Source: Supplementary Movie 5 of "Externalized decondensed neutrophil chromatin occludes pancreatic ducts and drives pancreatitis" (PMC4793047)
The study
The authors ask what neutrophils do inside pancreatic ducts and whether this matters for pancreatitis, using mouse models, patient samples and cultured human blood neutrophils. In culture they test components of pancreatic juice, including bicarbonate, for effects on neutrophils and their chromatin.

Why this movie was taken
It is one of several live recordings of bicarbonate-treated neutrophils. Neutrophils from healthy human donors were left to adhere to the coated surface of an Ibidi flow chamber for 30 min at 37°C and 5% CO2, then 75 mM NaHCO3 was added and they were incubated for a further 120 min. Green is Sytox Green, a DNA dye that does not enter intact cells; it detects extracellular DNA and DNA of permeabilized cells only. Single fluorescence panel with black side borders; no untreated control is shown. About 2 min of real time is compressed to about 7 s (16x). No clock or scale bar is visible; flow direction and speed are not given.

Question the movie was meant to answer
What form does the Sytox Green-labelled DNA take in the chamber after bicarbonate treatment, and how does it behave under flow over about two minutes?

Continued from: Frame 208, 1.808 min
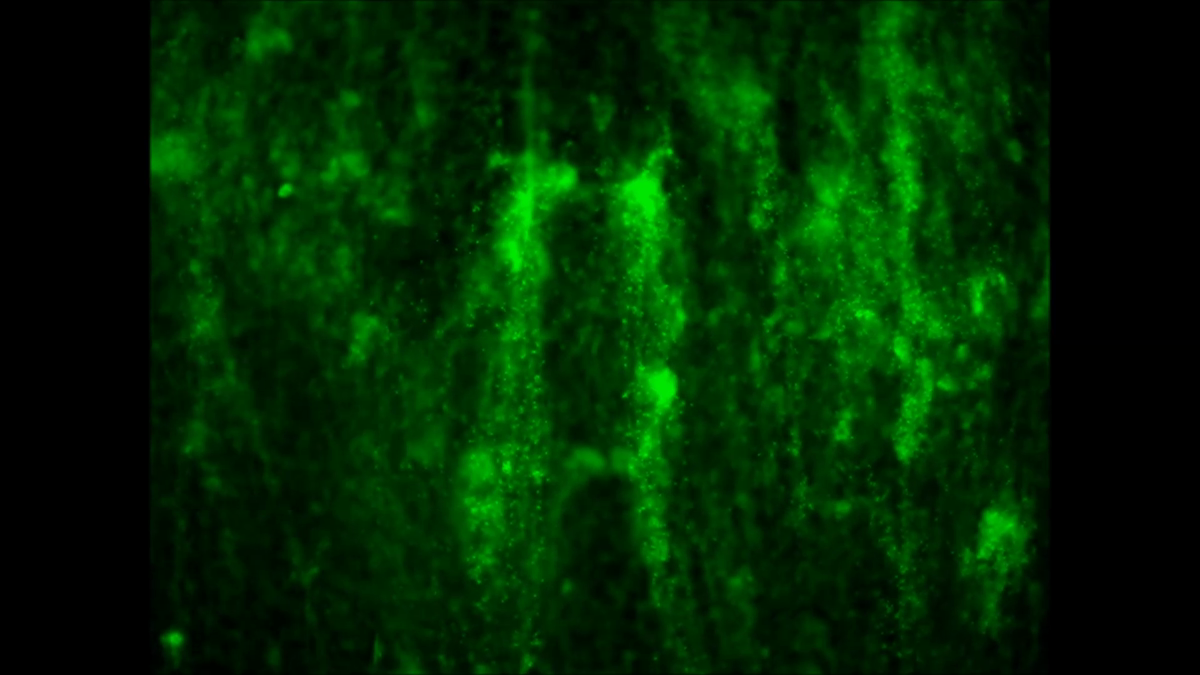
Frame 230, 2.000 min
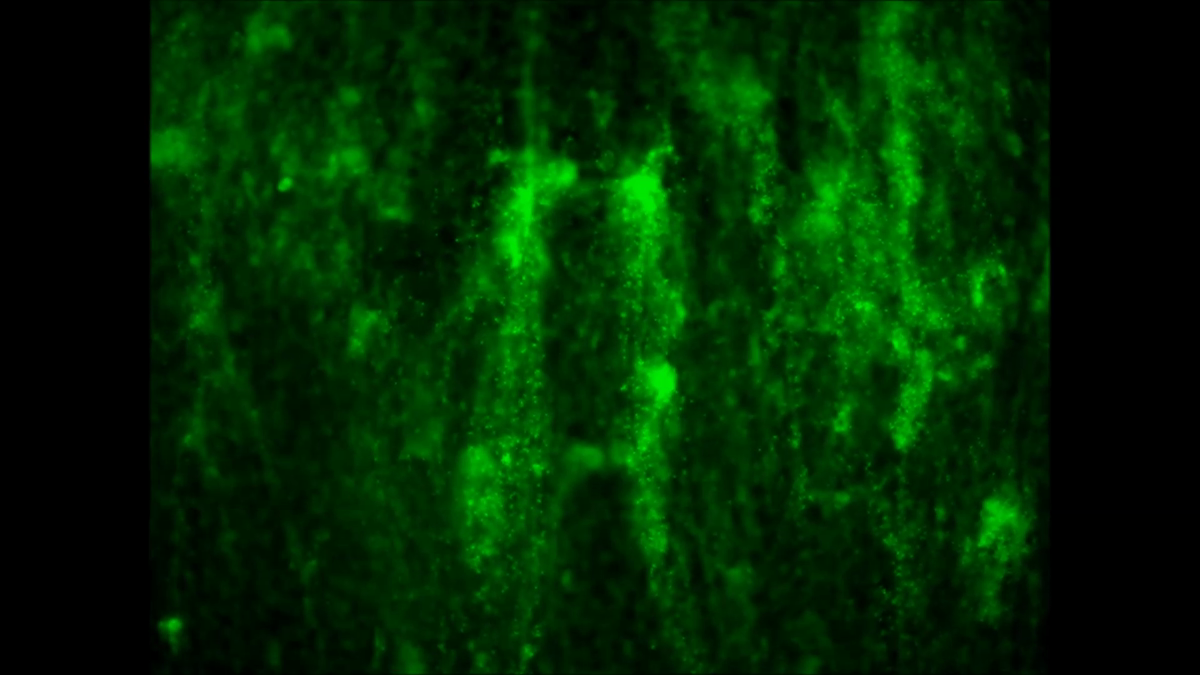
The extracellular DNA is still shortening upstream, slowly and without a new pull. The band heads shift slightly, the second band's clump a little more, and the mass's tail, the dense clump beyond it and the compact clump outside the first band farthest, at least twice as far as the heads. A relaxing network should decelerate, but this pace has stayed nearly even for almost half a minute and matches the creep of the opening seconds, so gradually fading drag may explain it better than relaxation alone. Backflow does not: one fragment sweeps downstream past the second band at about 1.91 to 1.98 min. The fragment on the mass's flank also slid downstream, and by about 1.93 min it nearly stops between the tail and the dense clump, perhaps caught there.

The strand at the foot of the lodged thread stays intact. No large aggregate detached through three pulls, although the small wisp probably did: the DNA forms cohesive, tethered, partly elastic aggregates, which in a duct could resist washout. Without a control, this movie cannot show that bicarbonate produced them, nor that they are NETs rather than necrotic DNA.

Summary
Sytox Green reports DNA outside cells or in permeabilized cells. From the first frame, two hours after bicarbonate, this DNA forms long bands, a ragged mass, clumps and strands. It behaves as a tethered viscoelastic network: upstream parts move least, probably because they are stuck to the surface or to cells, while compliant parts trail downstream. The movie opens with a slow upstream creep. Drag then apparently surged three times, at about 0.20–0.26, 0.43–0.48 and 1.31–1.33 min, and each time the mass's tail moved two to four times as far as the band heads. Creep followed the second surge until about 0.95 min, and slow recoil followed all three. Loose fragments ran downstream throughout, including during recoil, so recoil reflects easing drag and stored tension rather than reversed flow. A strand arrived from upstream at about 0.70 min and was lodged by 0.95 min. The small speckled wisp between the bands slid past blurred patches and left the field at 0.445 min, probably swept away.

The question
The movie answers this partly. The form is clear: the DNA is in dense aggregates, elongated bands and connecting strands, mostly along one axis (0.000, 0.480 and 1.310 min). Under flow these stay attached, stretch unequally and partly recoil (compare 0.000, 0.306, 1.310 and 2.000 min). No large aggregate visibly detaches, although the wisp probably did, and the lodged strand shows that some DNA travels. Passing fragments show the flow's direction, but its speed near the aggregates is unknown. In other work, a high bicarbonate to CO2 ratio promotes NET release (PMC5145884). Without a control or a histone, elastase or citrullination label, this movie cannot show that bicarbonate caused the aggregates or that they are NETs.

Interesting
Extension is only partly recovered: at 2.000 min the tail is shorter than at 1.310 min but far longer than at the start. Crosslinks may store tension while entangled fibres slip permanently. I am moderately sure of the behaviour, less of the mechanism, because flow persists and residual drag could hold the tail extended. Apply known flow steps with long stops, with and without DNase or protease, and track bound beads.

A drifting strand lodges beside the mass (visible at 1.310 min). Its foot slowed first, and it stretched and sprang back with the network in the third surge, so it is held elastically. A smaller fragment nearly stopped beside the mass at about 1.93 min. Aggregates may grow by capturing DNA, which could help plug a duct. I am fairly sure of the arrival and holding, but unsure whether neighbouring DNA or the surface held it. Perfuse differently labelled NET fragments over formed aggregates, with histones blocked or not.

Upstream heads return after every surge. Cells or the coating could anchor them, which is a guess. Label membranes and adhesion receptors, vary the coating, and raise shear until detachment.

